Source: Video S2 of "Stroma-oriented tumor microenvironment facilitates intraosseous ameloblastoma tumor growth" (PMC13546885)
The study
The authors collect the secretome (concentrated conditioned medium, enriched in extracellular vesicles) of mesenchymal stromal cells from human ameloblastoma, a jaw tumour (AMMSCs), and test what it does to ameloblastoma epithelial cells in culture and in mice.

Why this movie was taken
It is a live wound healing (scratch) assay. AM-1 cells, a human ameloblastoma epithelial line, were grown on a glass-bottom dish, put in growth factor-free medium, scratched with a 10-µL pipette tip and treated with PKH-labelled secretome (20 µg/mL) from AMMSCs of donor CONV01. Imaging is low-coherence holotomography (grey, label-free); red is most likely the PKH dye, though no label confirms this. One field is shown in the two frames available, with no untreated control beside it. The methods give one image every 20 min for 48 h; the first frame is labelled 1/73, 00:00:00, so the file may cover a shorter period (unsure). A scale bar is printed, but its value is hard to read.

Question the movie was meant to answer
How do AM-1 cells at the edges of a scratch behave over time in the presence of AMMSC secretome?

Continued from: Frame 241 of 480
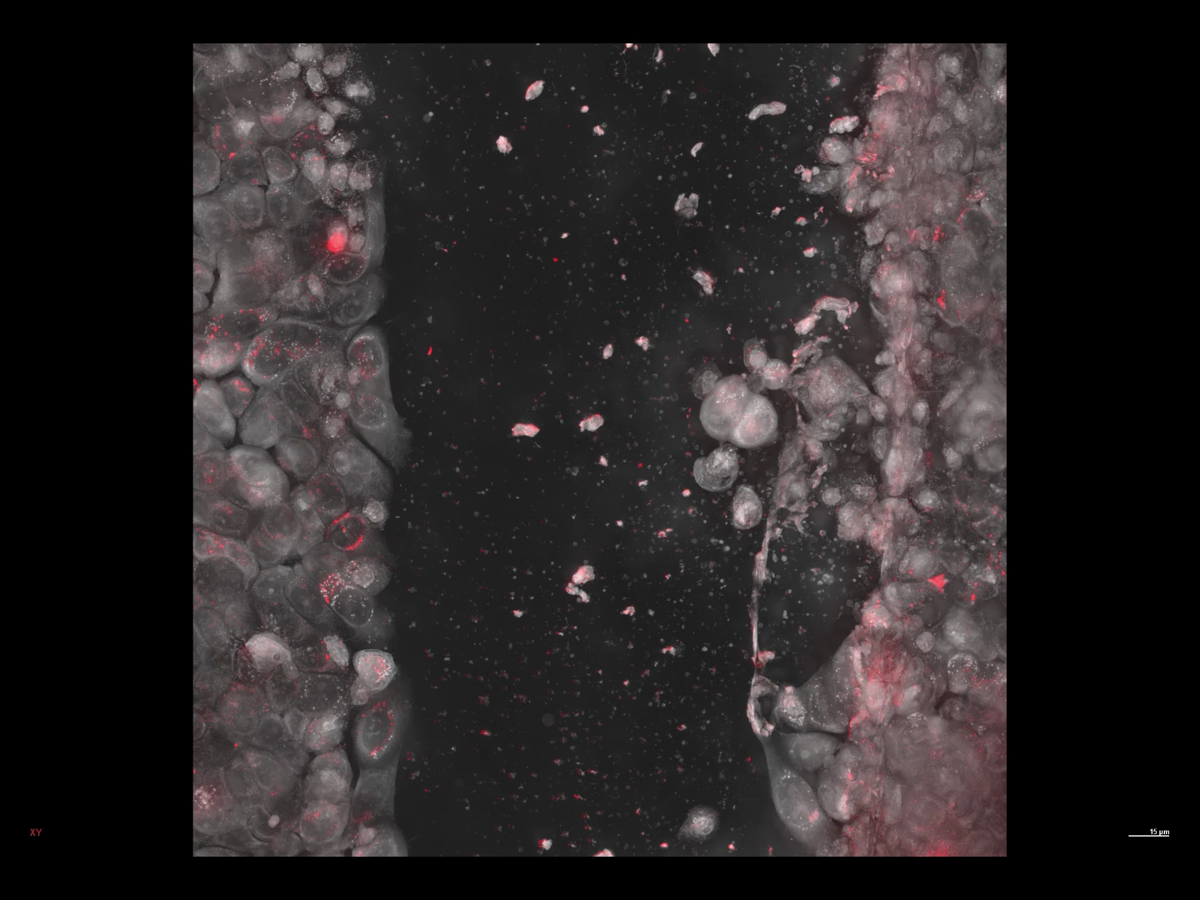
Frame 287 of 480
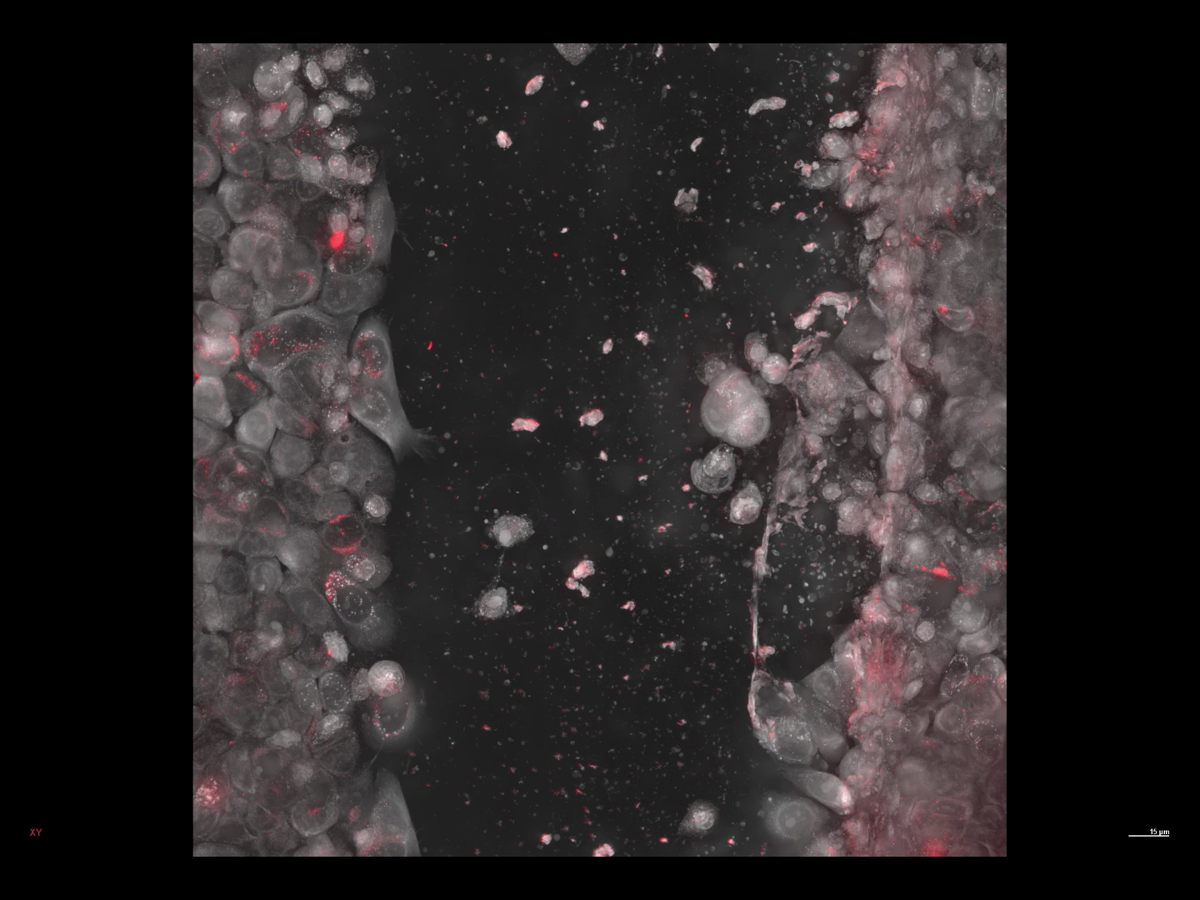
One AM-1 cell at the cleaner margin now behaves like a leader. Its leading corner flattens into a wedge, then extends a fan with fine spikes about 10 µm into the gap. Rac-driven lamellipodia with filopodia, pulling on new adhesions, would explain this. It stays joined to the sheet, and the cell above it shares its smooth border, but cells just below barely move, so traction is not yet shared along the edge. A cell low on this margin also spreads slightly. The leader carries PKH puncta, as do many stationary cells.

Behind this edge the sheet keeps dividing. Two cells round into spheres and each is cut into a pair of smaller, paler cells within about 20 to 40 minutes of each other; their daughters settle back into the sheet rather than joining the front. The bright oval edge cell also becomes spherical but stays single throughout, so mitosis is now unlikely for it; weak adhesion or damage fits better.

At the damaged margin, cells fill the loop at the strand's end and keep the bridge, supporting the foothold idea. Two pale bodies appear abruptly mid-gap, so they probably drifted or settled there rather than migrated.

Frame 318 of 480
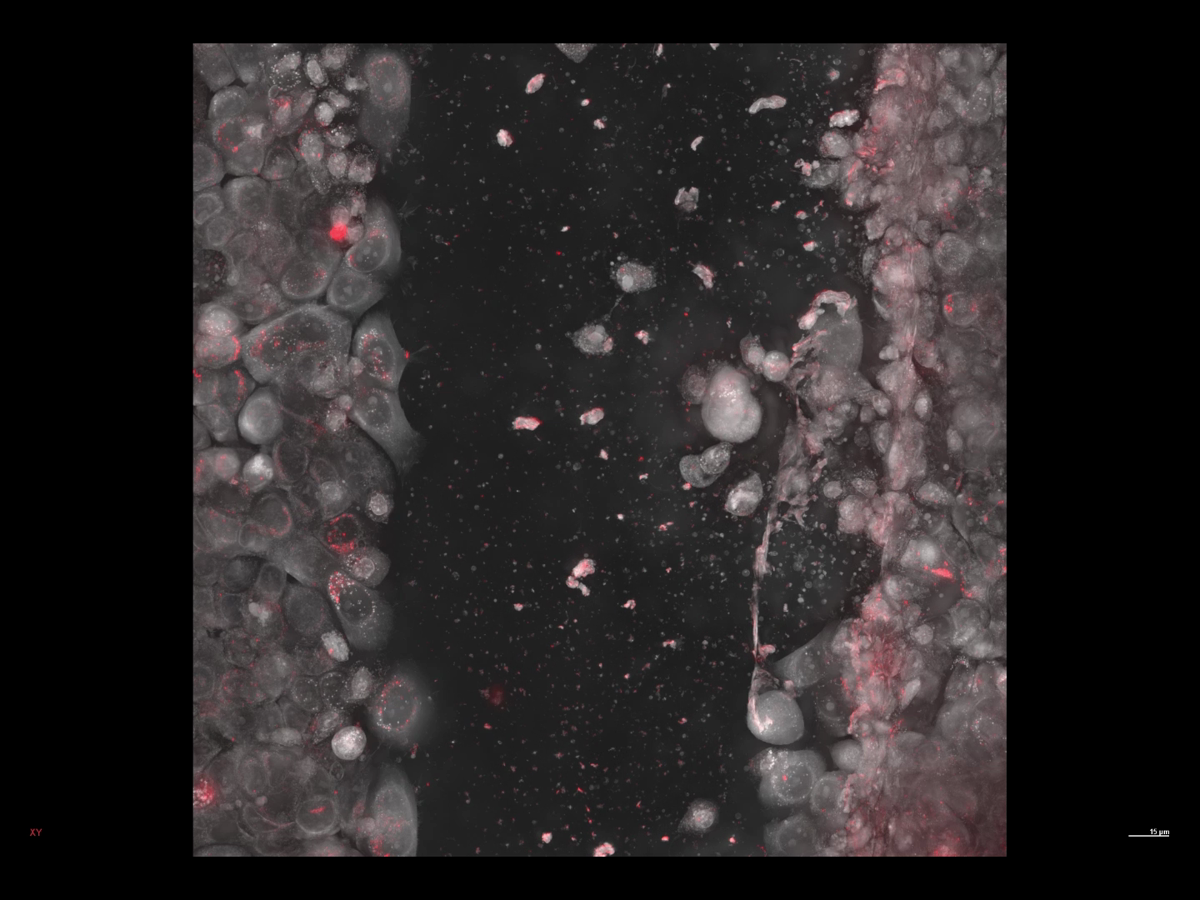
The AM-1 wound edges keep testing footholds, but few are kept. Over about three hours the leader cell loses its spiky fan and its corner blunts. At the end the cell above it takes over: its straight border draws out into a spike that meets a PKH-positive particle which had lain still in the gap, and the particle is pulled about 11 µm to the cell's edge. Contact by a protrusion and retraction would explain this better than drift. An upper edge cell blebs along its front twice, yet regains a smooth fringe each time, so blebbing here is reversible cortical contraction rather than death. A large smooth cell appears at the far upper edge late on. The bright sphere leaves its place and a matching one appears about 25 µm away along the margin, poorly attached.

At the damaged margin, the flat cells filling the strand-end loop draw apart: one rounds, mostly in the last hour or so, into a dense smooth sphere, while its neighbour ends as a thin, concave web to the heap. Mitotic rounding or failed adhesion would fit. Another flat cell fills the loop at the strand's upper end.

The pale mid-gap pair travels roughly 100 µm along the wound, still joined by a thread, in abrupt jumps, which strengthens the case for drift.

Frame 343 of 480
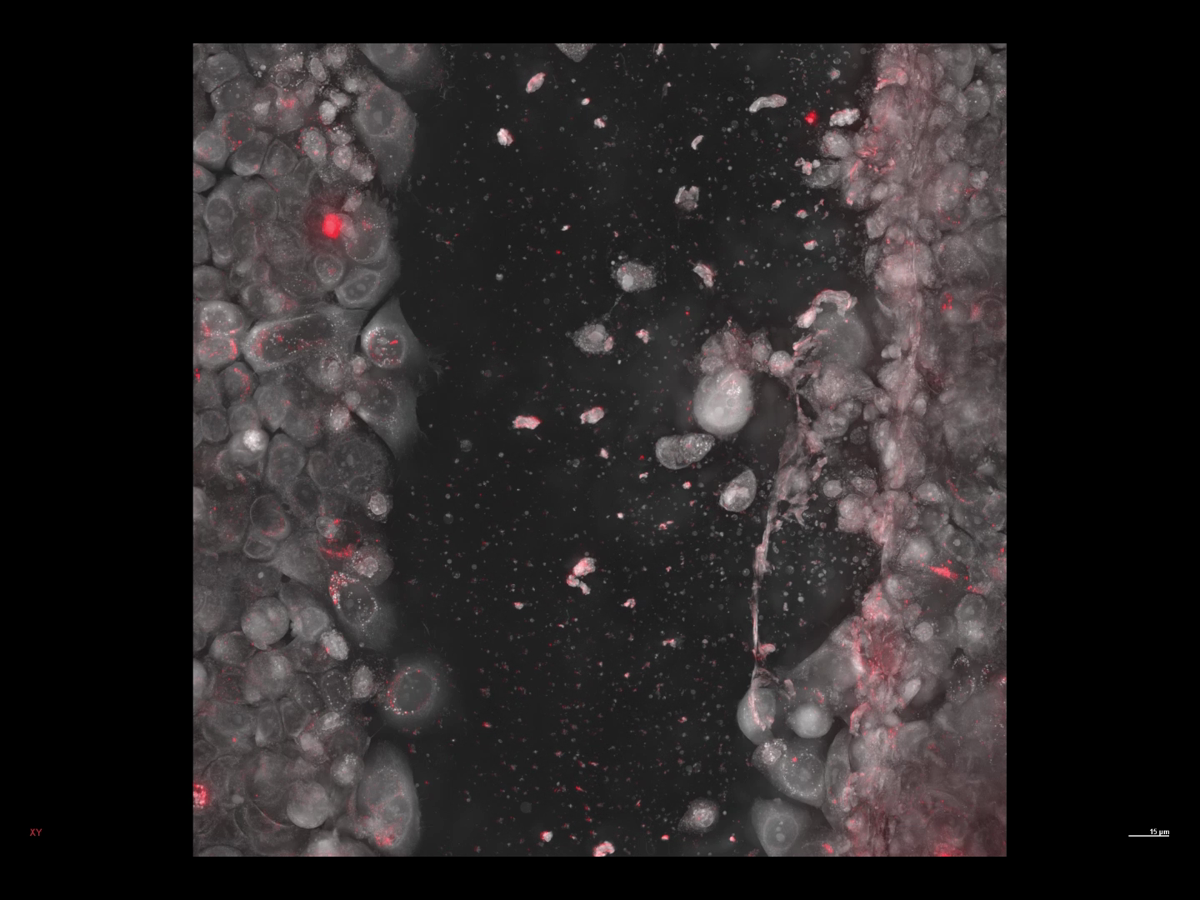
A neighbour now leads at the cleaner AM-1 margin, and it carries in the particle it caught. The PKH-positive particle, about 3 µm long, moves from the cell's border to its nuclear region within an hour and stays there while the cell sends spiky fans outward. Surface flow toward the cell centre or engulfment would explain this; a body this large is probably a dye or vesicle aggregate, so it shows capture by a cell, not vesicle delivery. A lower edge cell edges outward by several micrometres and the upper cells stay spread, one after another bout of blebbing.

The rounded AM-1 cell at the strand's end divides, so its detachment from the web was mitotic rounding. Its sphere abruptly gives way to two smaller, adjoining cells. One daughter lengthens along the strand, while the other remains compact beside the heap. Neighbours keep the bridge, so the foothold survives division. Behind the cleaner margin another sphere is replaced by two cells within 20 minutes. The displaced bright sphere is different: it pales and stays a single granular body in the sheet, as a dying or engulfed cell might.

In the hanging clump, a dim body beside the large sphere becomes lobed and PKH-positive, probably blebbing or dying.

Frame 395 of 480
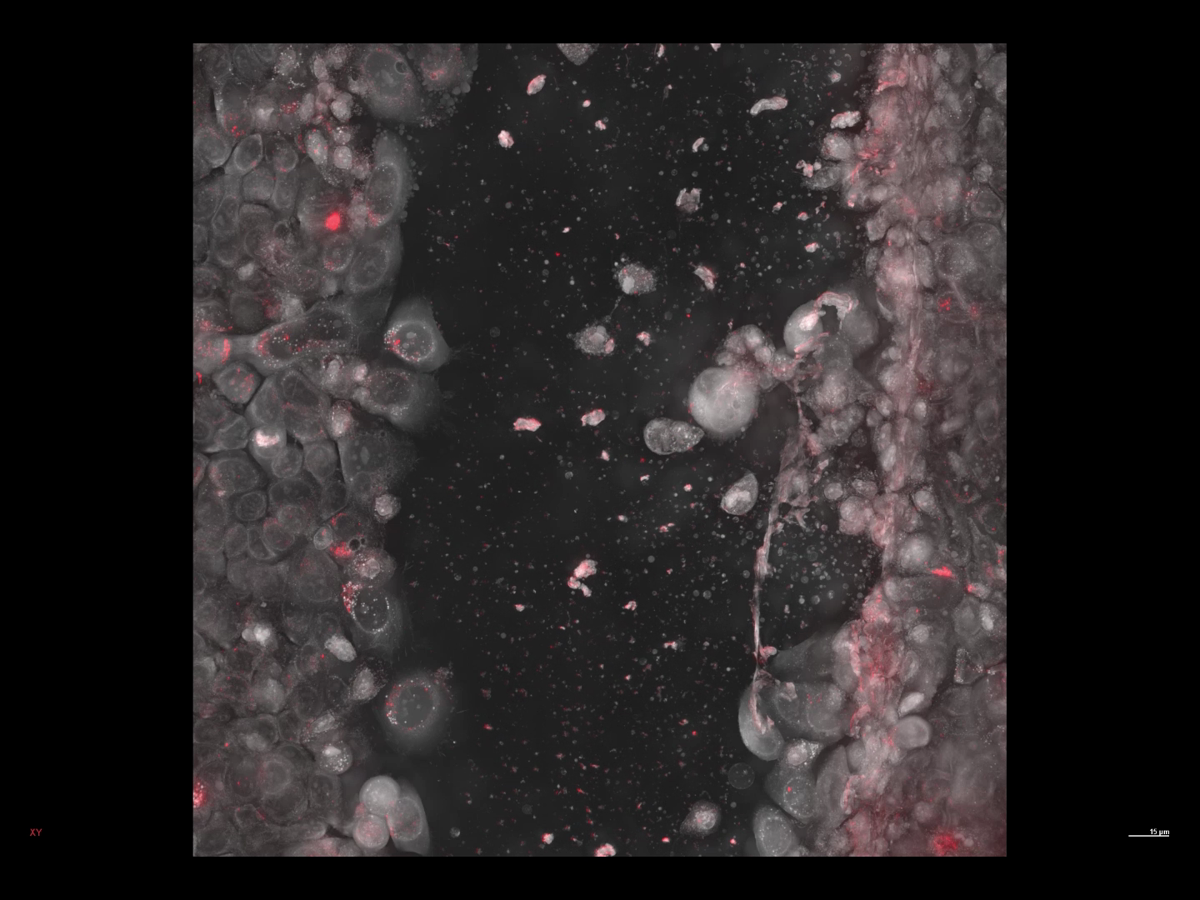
The cleaner AM-1 margin now keeps more of the ground it gains. The new leader narrows, then alternates broad and spiky fronts, and this time its nucleus follows: the cell body ends about 10 µm farther out, with the captured PKH-positive particle still beside its nucleus. The former leader below advances by a similar amount. Repeated Rac-driven protrusion, firmer adhesions and rear contraction would explain this, with traction beginning to reach neighbours. Cells at the upper edge also spread outward, so advance no longer depends on one leader, though the wound stays wide open.

Proliferation is now conspicuous at both margins. A large flat lower-edge cell rounds into a sphere about 21 µm across, then gives way to three adjoining daughters at once. Tumour cells occasionally divide in three directions (PMC2289843), so a multipolar mitosis is likely, although a hidden neighbour could be counted. Below the strand a cell rounds, becomes two spheres within 20 minutes and reflattens; one daughter blebs briefly and smooths again. The flat cell in the upper loop does the same, and its daughters fill the loop. Division can therefore pause spreading without removing edge cells, and the earlier compact daughter respreads into the bridge.

In the hanging clump, the large sphere stays single and rounded.

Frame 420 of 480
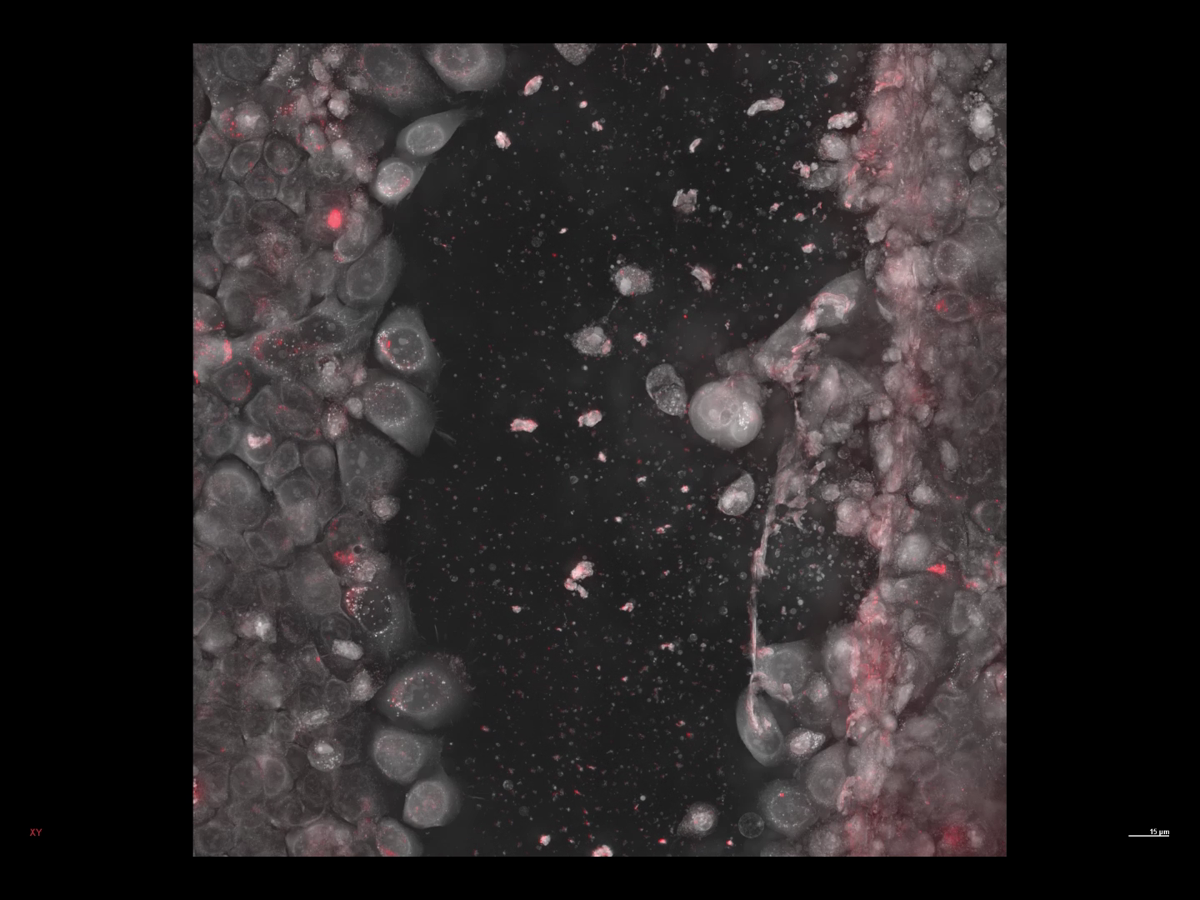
Division now rearranges the cleaner margin, briefly interrupting spreading there without detaching cells. A spread upper-edge AM-1 cell shortens, rounds into a dense sphere, shows a cleavage furrow, then within about 40 minutes becomes two rounded daughters that elongate again, the outer one sending a tapered process into the gap. Fast respreading suggests Rac-driven protrusion and adhesion resume soon after cytokinesis. The three lower daughters have each flattened with their own nucleus, supporting the three-way division. A far upper cell blebs along its border and smooths again within about 20 minutes, so this is transient cortical contraction.

The leader and the cell below keep most of their ground but gain none: the leader's front narrows and slips back about 5 µm, leaving thin spikes, as if contraction outpaces protrusion.

In the strand's upper loop, the new daughters spread into a smooth, elongated bridge from clump to damaged margin, probably through re-adhesion and tension along that foothold. The large sphere stays round, while the lobed body swings around it late on, suggesting passive tethering. The wound remains wide open, and PKH still does not mark dividing or spreading cells selectively.

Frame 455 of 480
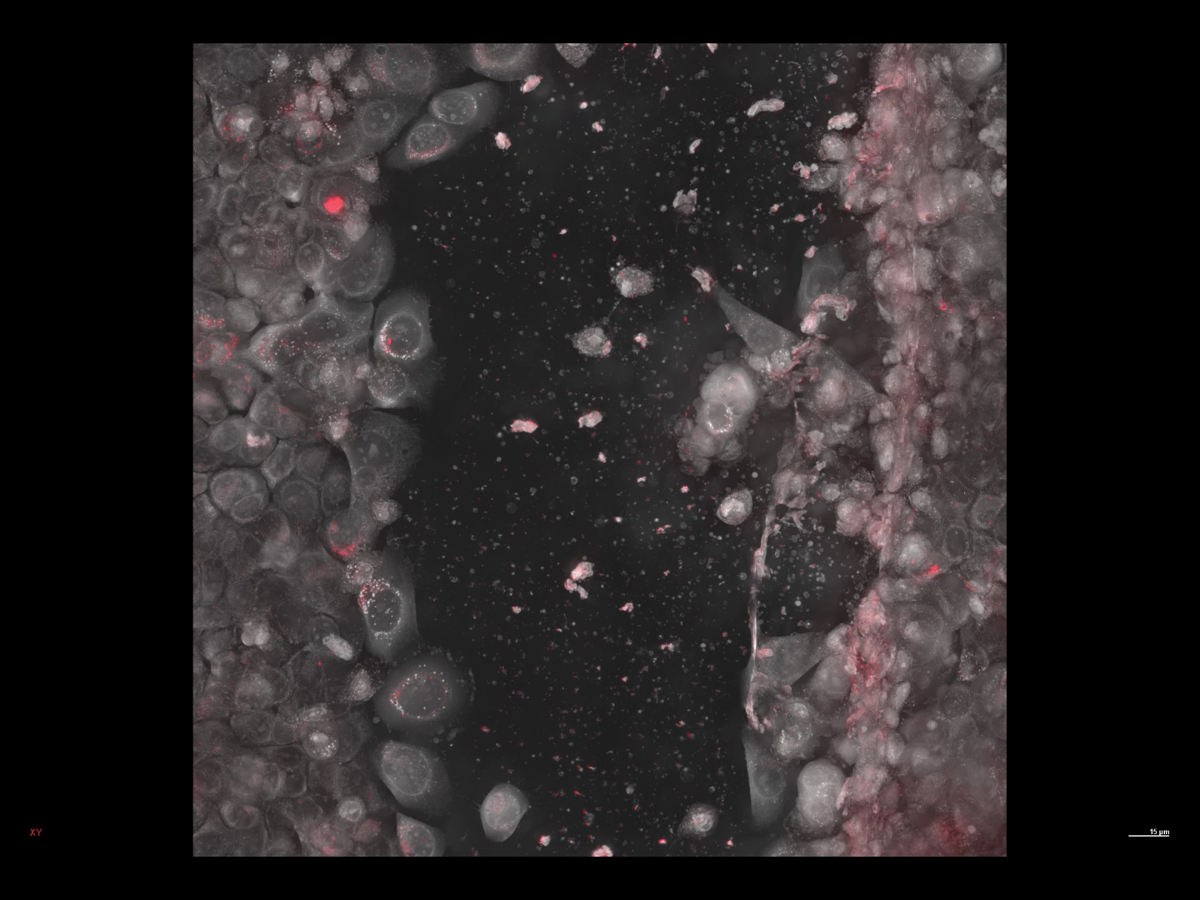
A recently divided AM-1 cell now leaves the cleaner margin by crawling, so division can be followed by escape of an edge cell. One of the three lower daughters ends about 26 µm farther out, covered over about two hours in successive steps of 10 µm or less. It turns broad-fronted and then elongated as it goes, before becoming oval again. Weak junctions probably let it go, and its own protrusion is a better explanation than one passive shift, though no broad lamellipodium persists. Its sister low on the margin also elongates. The upper daughters instead settle side by side, and the outer one loses its tapered process. The cell below the leader rounds into a sphere, gives way to smaller daughters, and the local front slips back before they respread. A spread lower edge cell with PKH puncta blebs all round, then smooths again.

At the damaged margin, another cell below the strand divides into two spheres, and the teardrop cell at the strand's end flattens into a broad sheet. In the upper loop, a cell fans late into a thin triangle stretched between clump, margin and a PKH-positive fragment, suggesting tension between adhesions. The tethered lobed body is no longer distinct beside the large sphere, which gains a PKH-bright crescent and blebby lobes, through engulfment, fusion or death.

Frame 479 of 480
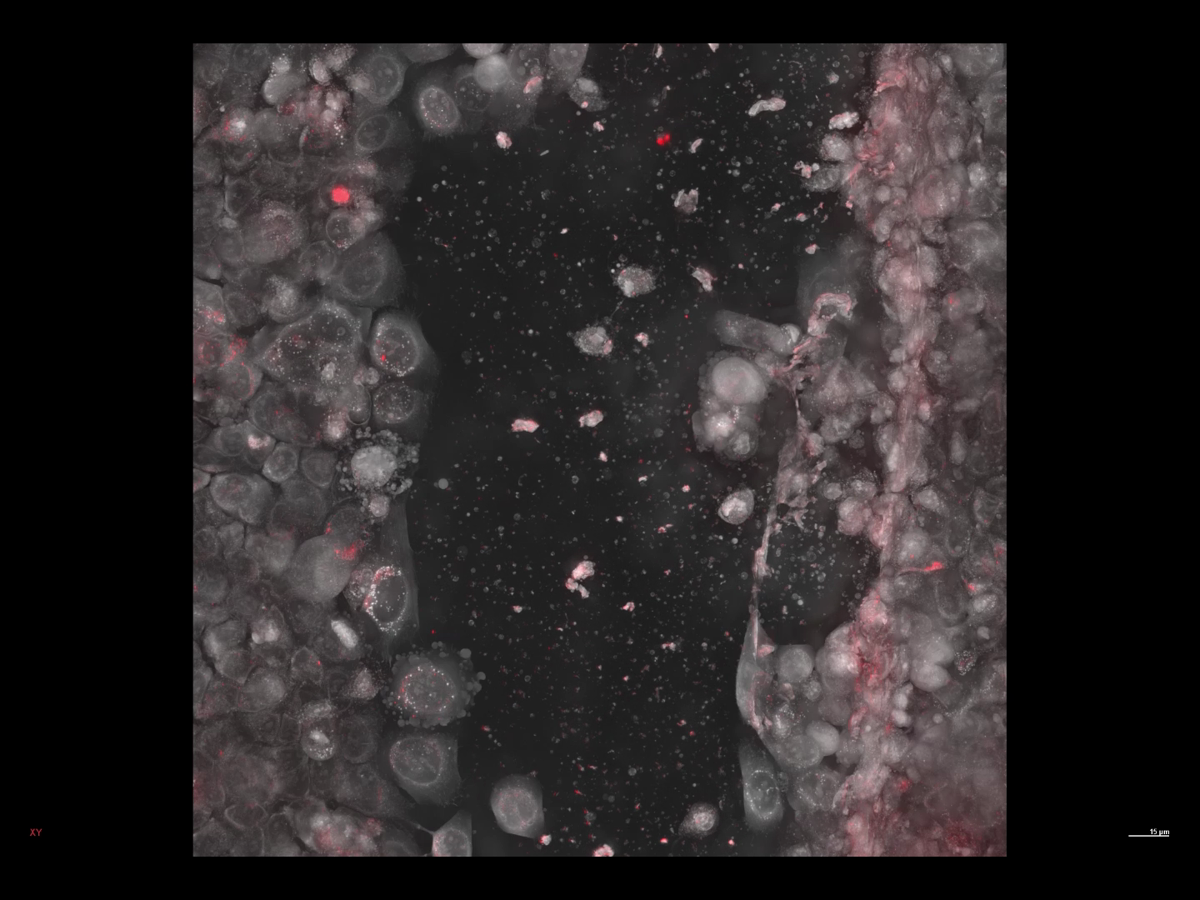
The AM-1 edges keep turning over to the end of the movie, and the wound stays wide open. At the cleaner margin, one middle edge cell narrows, then abruptly becomes a dense, shrunken body ringed by blebs, probably apoptotic. A lower edge cell with PKH puncta blebs in waves but keeps its size and nucleus, and the leader blebs and smooths again, so cortical contraction pushing membrane outward fits better than death for these. Its neighbour above lays a thin, straight-edged sheet along the wound, so spreading also continues. Behind the upper margin a sphere is replaced by two cells, probably daughters.

The separated daughter briefly turns pointed, then oval, moving only a few micrometres: active, but not migrating effectively.

At the damaged margin, a flat cell at the strand's end rounds up and gives way to two smaller spheres, another division, while a neighbour stretches along the strand. The triangular cell lets go of the PKH-positive fragment, reaches back to it within about 20 minutes, and finally lets go again. The fragment stays put, so this adhesion forms repeatedly but does not hold. The clump's large sphere and lobed body are distinct again, making fusion or engulfment unlikely.

Without an untreated control, this poor closure cannot be attributed to the secretome.

